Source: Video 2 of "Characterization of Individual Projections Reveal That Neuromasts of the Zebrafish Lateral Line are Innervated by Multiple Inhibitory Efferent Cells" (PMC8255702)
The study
The authors use mosaic transgenic labelling in zebrafish embryos and larvae to map the projections that individual inhibitory efferent neurons of the hindbrain send to the lateral line, a sensory system that detects water flow through clusters of hair cells called neuromasts. They also film how these projections grow.

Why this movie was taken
It is one of several higher-magnification time-lapse recordings of the posterior lateral line, made to look at a single neuromast. The fish is Tg(HGn39D; dmrt3a:GAL4;UAS:tdTomato), with no drug or injury. Cyan (eGFP) marks sensory afferents; magenta (tdTomato, expressed in only some of the cells) marks inhibitory efferents. Top panel: both channels; bottom panel: the magenta channel alone. Live, anaesthetised fish, probably confocal with a 63x objective; the exact age for this file is not stated. The printed clock runs from 00:00 to 14:00 hh:mm over 106 frames, so about 8 min per frame. Scale bar 20 µm.

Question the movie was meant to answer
How and when do inhibitory efferent projections grow along the lateral line nerve and connect to a neuromast, relative to the sensory afferents?

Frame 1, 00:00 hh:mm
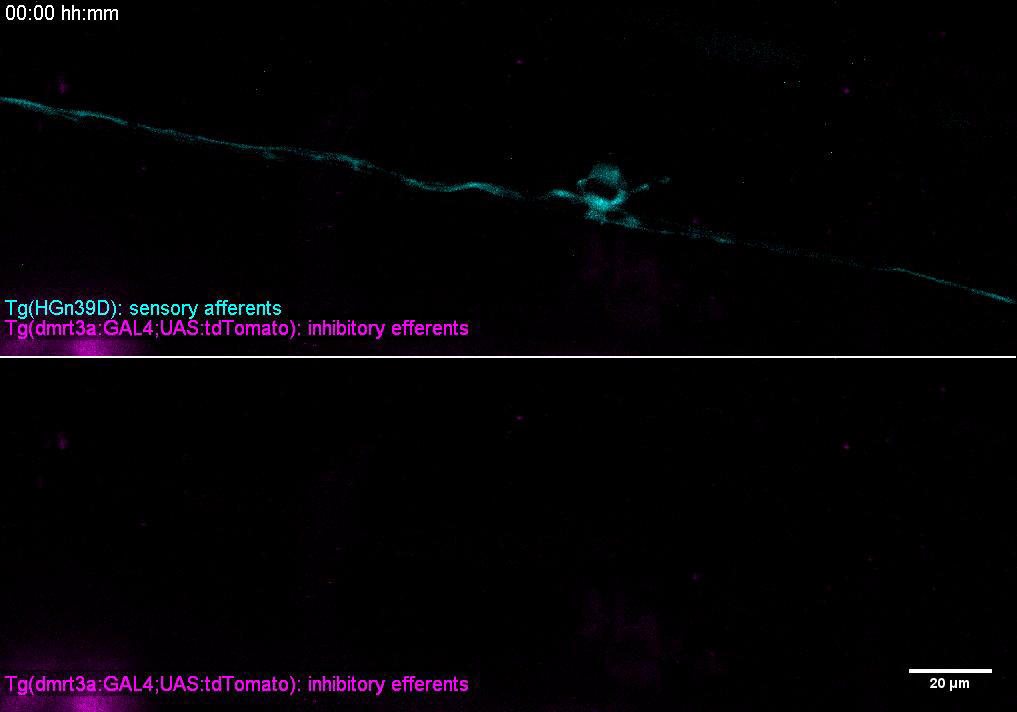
The posterior lateral line detects water flow along the fish's flank. Hair cells in each neuromast convert cupula deflection into glutamate release onto afferent endings, and the afferent neurons, whose cell bodies sit in a ganglion behind the ear, carry that signal to the hindbrain. Inhibitory efferent neurons run the other way. From other work, they are cholinergic hindbrain cells that damp hair cells during swimming, so the fish does not mistake its own motion for outside flow. The experiment asks when their axons reach a neuromast, and whether they follow sensory fibres already in place.

Here the sensory side is already wired. eGFP-labelled afferents form a continuous tract, with fainter stretches probably leaving the focal plane, and below one neuromast they branch into a compact terminal arbor. Its loops, about 10 µm across, surround unlabelled space probably filled by hair cells and support cells, which this line does not mark. A short side branch suggests the arbor is still exploring. Afferents also continue past this neuromast, presumably to serve others further along.

No tdTomato-positive axon is visible on the nerve or at the neuromast; the diffuse tdTomato-channel haze away from the nerve is not axon-like. Because labelling is mosaic, unlabelled efferents could already be present.

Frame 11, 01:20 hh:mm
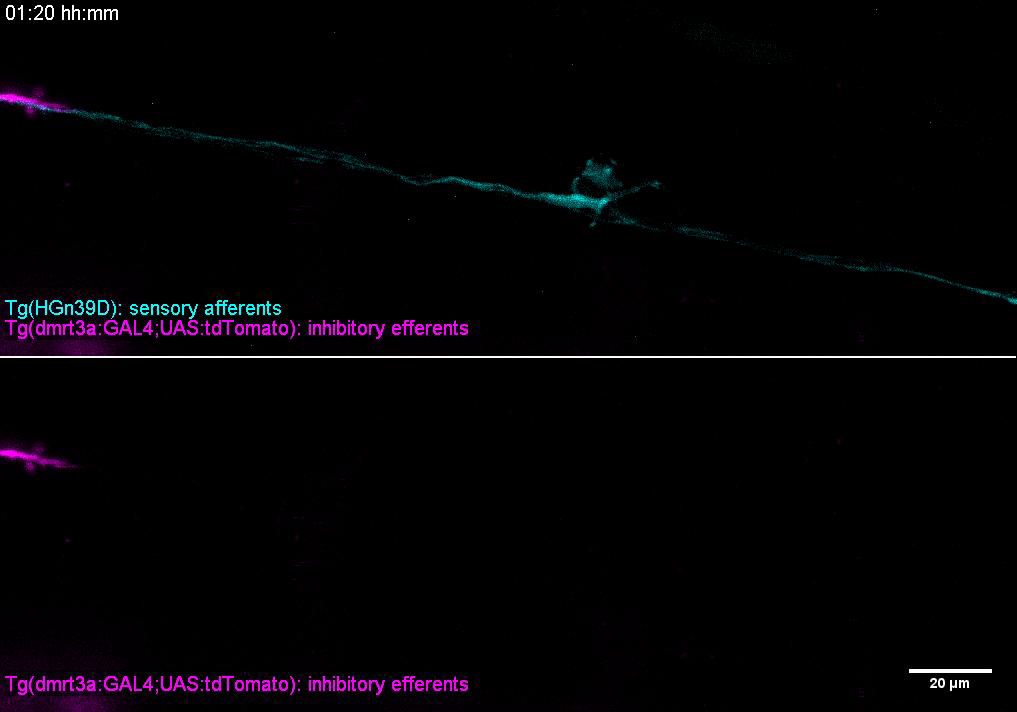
A tdTomato-labelled efferent axon has now entered this stretch of nerve, growing toward the neuromast along sensory fibres that were there first. A short, bright process is clear by 01:04 and reaches about 18 µm into view by 01:20. Its tip advanced roughly 10 µm in those last 16 minutes, or some 35–40 µm/h, though dim tip membrane makes this approximate. The tapering front is probably a slim growth cone, with actin-driven protrusion and microtubule extension behind it. Its close overlap with the eGFP tract suggests the afferents, or the glia wrapping them, provide an adhesive track, but overlap alone cannot say which.

Small tdTomato spots lay beside the nerve before the axon appeared and still flank it, so they may be unrelated to its growth.

The afferent arbor keeps its loop and side branch, while its base and lower processes change shape, partly perhaps through focus. No labelled efferent contact exists yet: the tip is still about 120 µm short of the neuromast.

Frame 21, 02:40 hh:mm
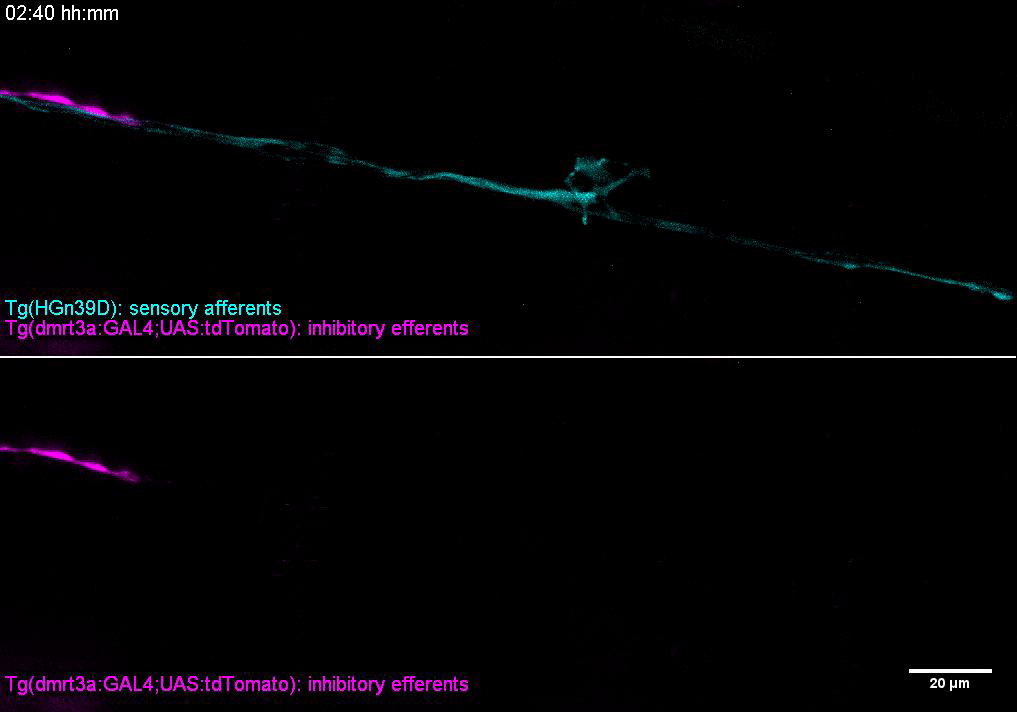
The efferent axon advances in bursts, extending, partly withdrawing, then pushing forward again while staying on the afferent tract. Its tip reaches about 33 µm into view by 01:44, falls back roughly 10 µm by 02:16, then regains that ground by 02:40, with a faint process possibly reaching further. The net gain is only about 15 µm in 80 minutes, so the earlier 35–40 µm/h described a burst rather than a sustained speed.

As the tip withdraws, the axon just behind it thickens, suggesting that membrane and cytoplasm draw back into the shaft. The slim front then re-forms, and two swellings lie along the axon by 02:40. The growth cone is probably losing and regaining adhesion, or testing guidance cues, as its actin protrusions collapse and rebuild; loss of dim membrane from focus could exaggerate the retreat.

The afferent arbor subtly remodels but keeps its side branch. The efferent remains about 110 µm from it, so no labelled contact has formed.

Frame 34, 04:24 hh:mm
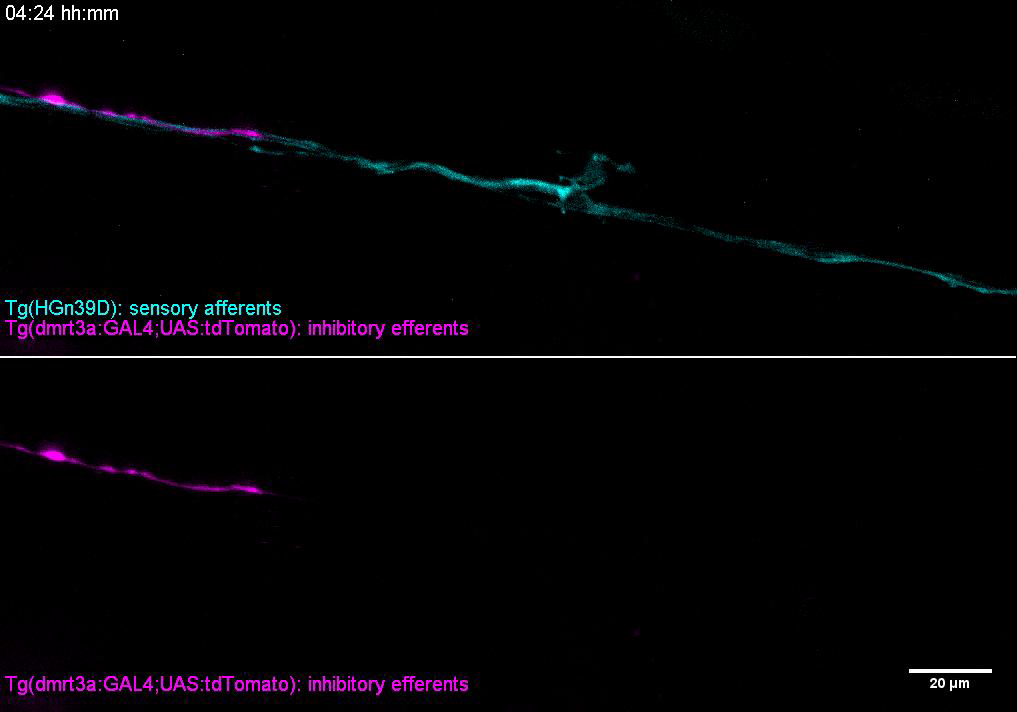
The efferent axon renews its advance along the afferent tract, and this time keeps most of the ground it gains. A faint leading process reaches well ahead at 02:56, but by 03:28 the tip has fallen back almost to its 02:40 position. Growth restarts slowly from a splayed, two-pronged front, surges about 23 µm between 03:44 and 04:08 (nearly 60 µm/h), then pauses. The gap to the neuromast narrows from about 105 to 73 µm in under an hour, so the average of roughly 35 µm/h is again set by surges and pauses. The splay fits a growth cone sampling the tract before committing to one prong.

Behind the tip, the thick shaft thins while one large swelling persists, drifting only a little more than the surrounding tissue. It may be a local store of membrane and organelles; nothing shows it is a synapse.

Afferent fibres separate near the efferent tip, yet the efferent stays on the main bundle. The arbor's round opening tightens from about 5.5 to 3.5 µm by 04:08, and by 04:24 only a tiny ring is left while terminals spread on its far side. Gradual closure favours terminal remodelling, or a shift of the cell it encloses, though a sharp step after 04:08 may be partly focus. No labelled efferent contact has formed.

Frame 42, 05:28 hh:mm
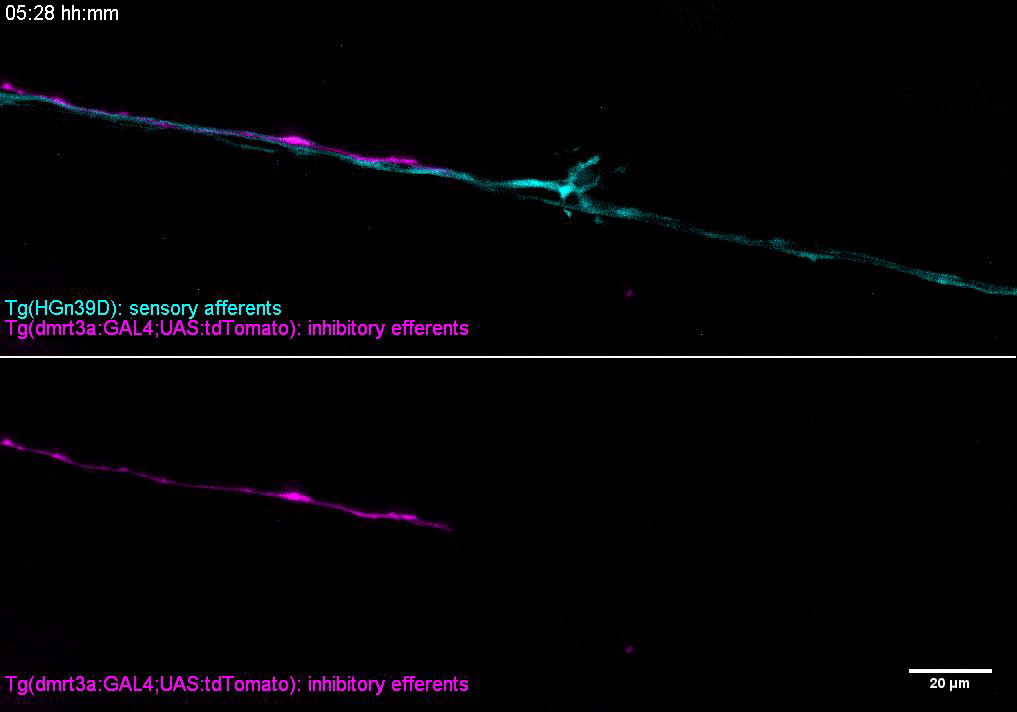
The efferent axon is now in its longest uninterrupted advance so far, closing the gap to the neuromast from about 73 to 27 µm in 64 minutes with no clear retreat. Growth is uneven: about 25 µm/h between 04:32 and 05:04, then roughly 50 µm/h to 05:28. Its growth cone is probably keeping its adhesions as microtubules consolidate the shaft behind it. The front briefly forks at 04:56, and by 05:28 a thin leading process extends past a thicker stretch, suggesting that it samples alternatives while staying on the afferent tract.

The large proximal swelling, stable until 05:04, shrinks to a faint bead during the fastest growth. That fits a transient store feeding elongation, though transport elsewhere or a focus change could also explain it. Nearer the tip, one swelling fades as another forms ahead, so these are mobile or short-lived rather than fixed synaptic sites.

The afferent arbor's side branch is mostly lost from view, through retraction or focus. No labelled efferent contact has formed.

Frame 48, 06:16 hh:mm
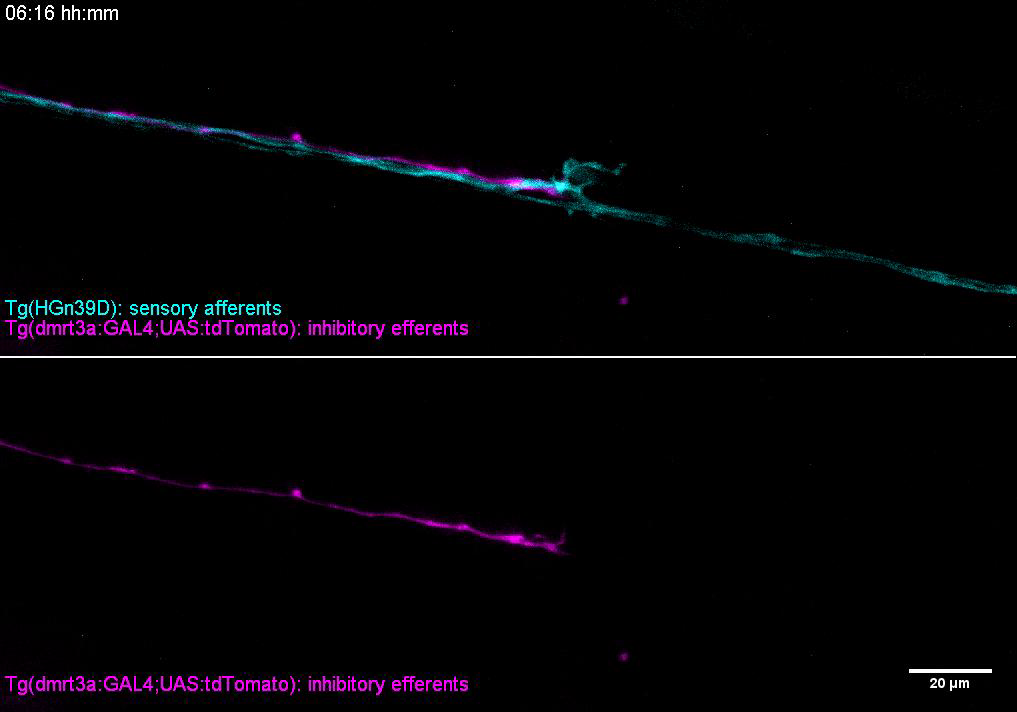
The efferent axon has reached the base of the sensory arbor and is switching from running to exploring. Its tip covers the last 28 µm or so in 48 minutes (about 35 µm/h) without clear retreat. Where the afferents split, it follows the strand leading to the neuromast rather than the fibres that bypass it. From 06:08 the slim front broadens, and by 06:16 it has short processes, one curving toward the neuromast and another pointing along the nerve. Growth cones often spread this way at choice points. Local cues from the neuromast, afferents or glia may be responsible. The tip overlaps the arbor's base but has not entered its terminals, so neither hair-cell contact nor a synapse is shown.

Behind it, one large swelling shrinks in place to a compact bead, perhaps as its contents move forward, while newer swellings form nearer the tip.

The afferent side branch is clear again, so its earlier loss was probably partly focus. The original round opening is not back: the afferents now form a domed mesh joined to the side branch, which suggests that the terminal has been reshaped.

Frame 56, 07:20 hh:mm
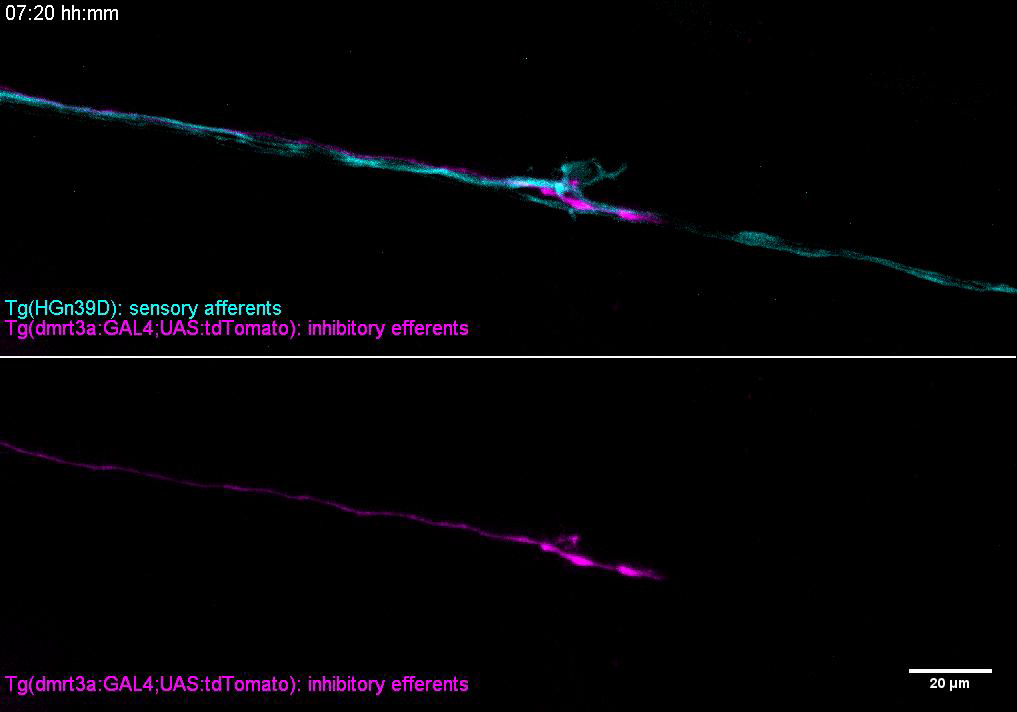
The efferent axon is now doing two things at once: its leading end grows past the neuromast while a short side branch remains at the base of the sensory arbor. Having reached that base along the neuromast strand, the main axon crosses to the afferent fibres that bypass it. The crossing is fast: the tip gains about 18 µm by 06:32 (nearly 70 µm/h). It then slows, reaching perhaps 27 µm by 07:12 before its faint front falls back a few micrometres. The growth cone probably resumed running as soon as one prong was on the bypassing fibres.

The side process fades to a wisp around 06:40, then strengthens into a small, branched tuft about 5 µm across, touching the stalk of the arbor. It is probably a collateral left by the splayed growth cone and stabilised locally, which would let one efferent serve several neuromasts, as other work describes. Overlap with the afferents does not show a hair-cell synapse.

The proximal beads disperse while thick swellings gather at the branch and behind the tip, suggesting that membrane and organelles are moving forward. The afferents keep their domed mesh and side branch.

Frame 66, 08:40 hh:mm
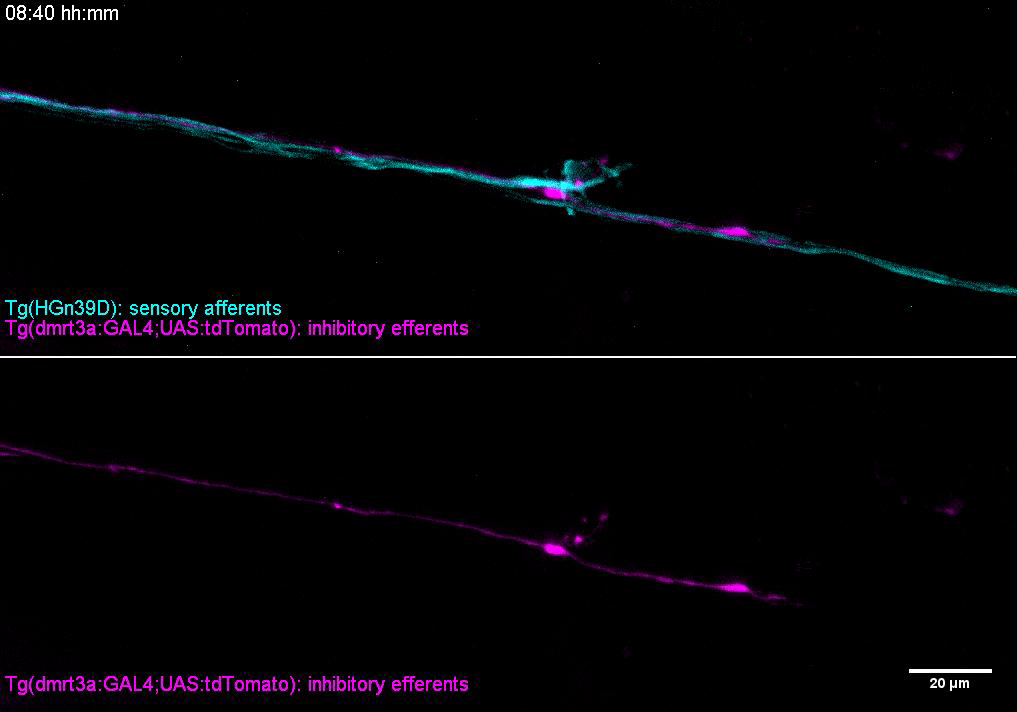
The efferent neuron is now serving two targets at once: its main axon extends about 34 µm further along the bypassing afferents, while its collateral grows into the sensory arbor. The main tip averages roughly 25 µm/h without clear retreat, slower than the run toward the neuromast, perhaps because membrane supply is now shared.

From about 08:00, the compact tuft sends out faint, beaded membrane. By 08:40 its beads reach about 15 µm from the branch point, overlapping the afferent loop and side branch. This strengthens the idea of a stabilised collateral seeking hair cells. The beads may be early varicosities, but they could equally be a thin process partly out of focus; no synapse is shown.

The paired swellings at the branch consolidate into one, and another grows behind the tip where the afferent tract widens, probably accumulating membrane and organelles. A faint second strand beside the proximal axon could be a follower efferent or a split shaft.

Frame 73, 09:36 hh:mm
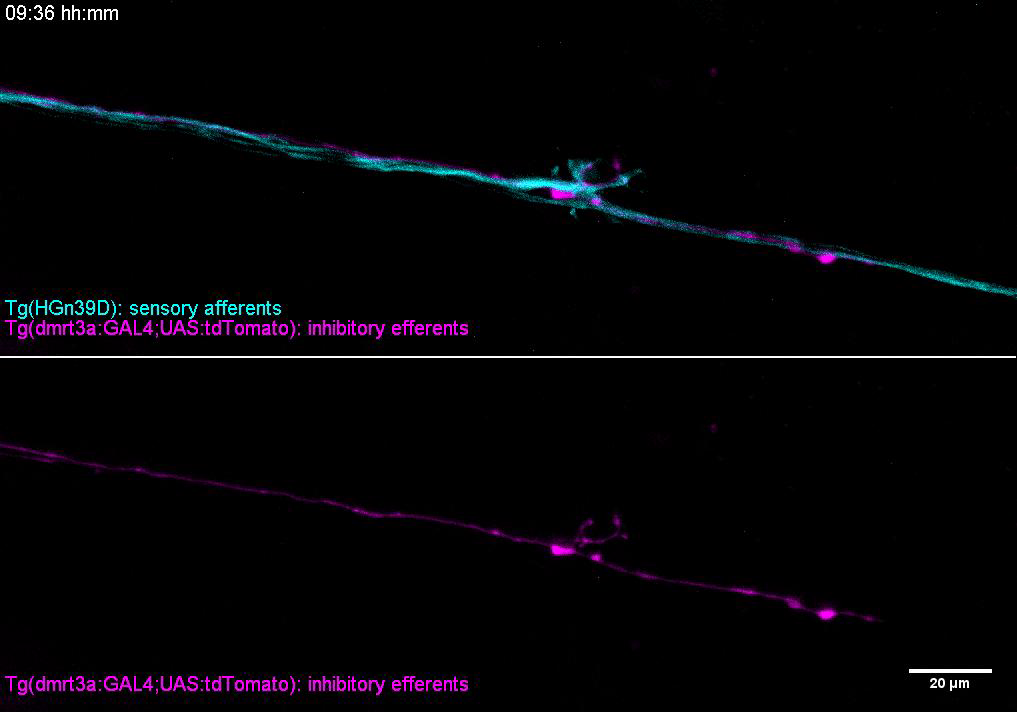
The efferent neuron's two ends have swapped pace: its main axon nearly stalls while the collateral elaborates inside the sensory arbor. The leading tip gains only about 7 µm by 09:28, then a slim process reaches roughly 12 µm further by 09:36. During the slow phase, the swelling behind the tip thins by 08:56 and a bulge builds at the front, becoming rounded by 09:20. Membrane and organelles are probably moving into the growth cone ahead of its next protrusion, although a one-frame surge could retract.

The collateral's scattered beads become joined by continuous thread, and by 09:36 two beaded arms form a cup about 9 µm across, overlapping the afferent terminals. This favours a real, branching terminal, probably arranging itself around unlabelled hair cells; synapses remain unproven. Its reach is still about 15 µm, so it has branched and filled in rather than lengthened.

The faint second proximal strand now extends about 13 µm into view, making a follower efferent somewhat likelier.

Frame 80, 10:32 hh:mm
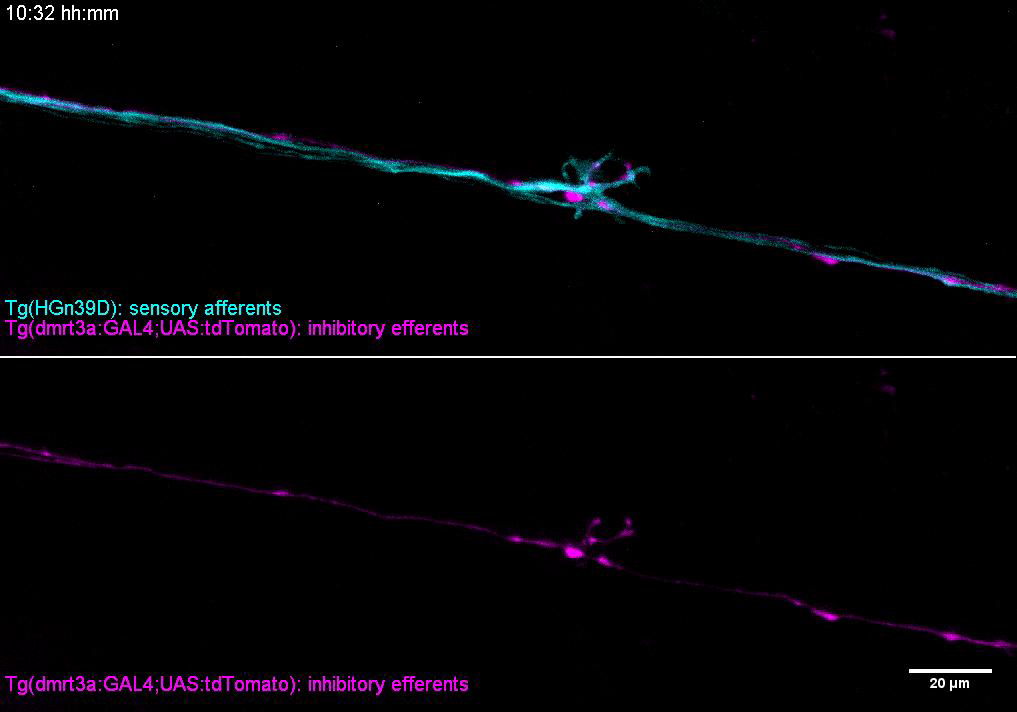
The efferent neuron now makes its fastest advance in the movie, carrying its main axon past the neuromast and out of view along the afferents. The surge at 09:36 did not retract: the tip gains about 21 µm by 09:52 (roughly 80 µm/h), then slows to near 35–40 µm/h and reaches the limit of view by about 10:16. Adhesion and protrusion were probably briefly well coupled.

The rounded bulge stays where it was and gradually shrinks as the tip leaves it behind, while a new swelling settles about 30 µm further on by 10:08. This corrects my idea that the bulge moved into the growth cone; it more likely acts as a local store, perhaps feeding growth ahead.

The collateral keeps its beaded, two-armed cup, about 8 µm across, so it persists without a growing tip nearby. From about 09:52 the afferents outline the space inside that cup more clearly, between their mesh and side branch. This lies several micrometres beyond the round opening that closed earlier, so efferent and afferent branches are probably shaping themselves around the same unlabelled cell or cells. Synapses remain unproven.

The second proximal strand now runs separately for roughly 15–20 µm and ends in a bright thickening, which favours a slower follower efferent with its own growth cone.

